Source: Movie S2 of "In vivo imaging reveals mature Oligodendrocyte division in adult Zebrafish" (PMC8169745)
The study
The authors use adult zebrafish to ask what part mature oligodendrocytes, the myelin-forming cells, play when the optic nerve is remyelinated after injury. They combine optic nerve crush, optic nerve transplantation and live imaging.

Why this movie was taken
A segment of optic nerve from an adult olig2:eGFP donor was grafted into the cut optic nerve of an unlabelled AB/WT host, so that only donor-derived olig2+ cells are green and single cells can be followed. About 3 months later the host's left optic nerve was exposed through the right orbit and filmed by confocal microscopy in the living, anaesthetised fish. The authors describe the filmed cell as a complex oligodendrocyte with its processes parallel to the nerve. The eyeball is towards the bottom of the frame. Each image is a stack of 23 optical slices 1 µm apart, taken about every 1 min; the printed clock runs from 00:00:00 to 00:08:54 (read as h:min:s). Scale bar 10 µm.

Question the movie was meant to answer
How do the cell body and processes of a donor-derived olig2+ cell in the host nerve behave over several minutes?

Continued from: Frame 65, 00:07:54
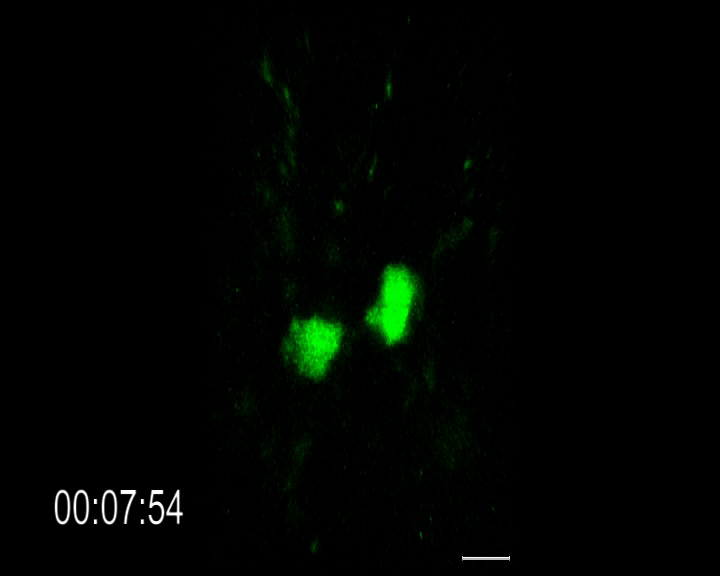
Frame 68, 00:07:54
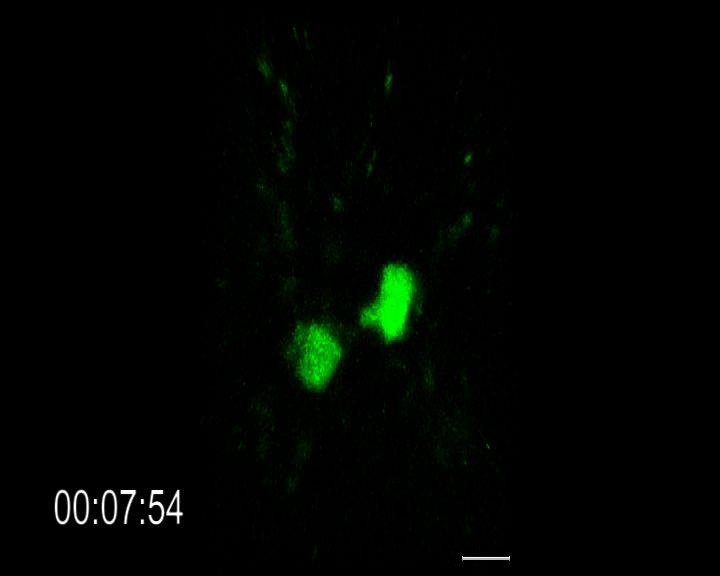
The oligodendrocyte keeps the lobe on the flank facing the bright body and shapes it into a short, distinct process. In this clearly new stack the lobe reaches about 4 µm from the column, up from 3 µm, with a squarer tip. A gain that small is close to measurement error, so its persistence and sharper outline are the stronger evidence for a real protrusion, probably actin-driven. The tip is still about 4 µm from the bright body, with only traces of haze between, so no neck has reappeared.

The bright body remains soma-sized but dims by about 14% and narrows from 12 to 10 µm, while sliding about 1.5 µm toward the eye. Streaks beside and beyond the column shift about 1 µm away from the eye, but a spot nearest the eye shifts about 1 µm toward it, so the tissue is stretching a little rather than drifting as a whole, and local stretch may account for part of the body's movement. A second donor-derived cell displaced locally and partly leaving the imaged depth would fit; cytoplasm spreading or draining elsewhere remains possible. The column shows no matching change in size, but its saturation could hide exchange of eGFP.

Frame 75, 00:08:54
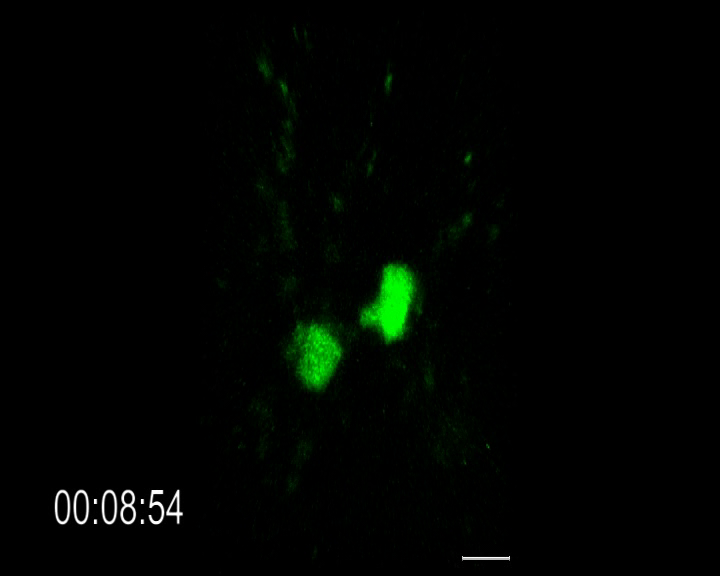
The oligodendrocyte shows no new behaviour: the column of soma and taper, its short flank process and the soma-sized bright body keep their shape, brightness and spacing. The background speckle also matches, so this is very probably the 00:07:54 stack still displayed under the 00:08:54 clock, and it does not show that the cell has settled.

Nine independent stacks now carry the account. The bright body appears in the last three, so it has lasted about two minutes, and the short process in two. Across them, the column keeps a lasting core, but it has lost about a fifth of its labelled area and most of its saturated centre since the start, while its flanks changed from minute to minute. How much of that is protrusion and cytoplasm flow, and how much is rocking in the living nerve, remains unsettled. A separate cell body is still a good reading of the bright body, because no lasting neck joins it to the column; the column's loss keeps transfer, or pinching off, in play.

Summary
Oligodendrocytes extend processes to optic nerve axons and wrap them in myelin, which speeds conduction and supports the axons. Here a donor-derived cell, surviving about three months after grafting, kept its cell body while its edge changed from minute to minute. Only nine independent stacks support this, because several views repeated under a new clock reading. The cell began with a soma tapering toward the eye, about 11 by 13 µm (00:00:00). By 00:01:59 it had a lobe on one flank and an eGFP-filled rod near the other. A second lobe and an outer patch were present at 00:03:57. At 00:04:57 a bridge joined the cell to the inner patch while the first lobe shrank. By 00:05:56 the bridge had thinned to a haze, and a soma-sized bright body lay over the outer patch's place. A dark gap separated the two from 00:06:55, when the cell grew a short process toward the body, which persisted to the end. Actin-driven protrusion and cytoplasm flow are probable drivers, but not shown.

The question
Partly answered. A labelled cell body persists throughout, but it narrows, loses about a fifth of its labelled area and most of its saturated core, and its end away from the eye pulls back about 3–4 µm. Its flanks extend and withdraw lobes within one to three minutes (compare 00:00:00, 00:01:59, 00:04:57 and 00:08:54). Neighbouring streaks move only about 1 µm per stack, and not in the same pattern, so whole-nerve drift does not explain this, although local tilting or stretching could contribute. The thin processes parallel to the nerve are too faint to trace to the soma, so their dynamics remain unresolved. The bright body (00:06:55, 00:08:54) may be a major extension of this cell or a separate one. The movie shows neither myelin nor axon contact.

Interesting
First, the soma-sized body gained its brightness within about a minute. It could be cytoplasm moved along a branch, a second donor cell lying beneath or entering the imaged depth, a cell body pinched off in a division, or a motile phagocyte carrying eGFP. The column dimmed and shrank as the patch and then the body brightened, which favours transfer or pinching off; but labelled signal still rose about 30% overall, and the gap later opened, which favour a separate cell. I cannot choose between these. Two other films of the study matter here: in Movie S1 a bright body beside one olig2+ cell also separates within about a minute and fades, and in Movie S3 a labelled retinal cell, presented as dividing, splits within a few minutes. A nuclear marker, membrane label, unsaturated deeper stacks and a phagocyte reporter would discriminate; photoconverting the soma would test transfer.

Second, the short process grows where the bridge had been and points at the body. This could mean regrowth along an earlier branch or contact between cells; low confidence, from one event. Faster membrane imaging with labelled axons could test it, as could repeated encounters.

Third, the lobes form and withdraw quickly for a cell described as mature. In Movie S1 another olig2+ cell in a host nerve keeps its soma outline nearly constant for 15 minutes, so exposure and imaging do not make every such cell change shape. Mature cells may retain edge motility useful for remyelination, or tissue movement may mimic it; moderate confidence in the shape changes, low in their function. An actin reporter, a mature-myelin marker, acute actin inhibition and uninjured controls would test this.

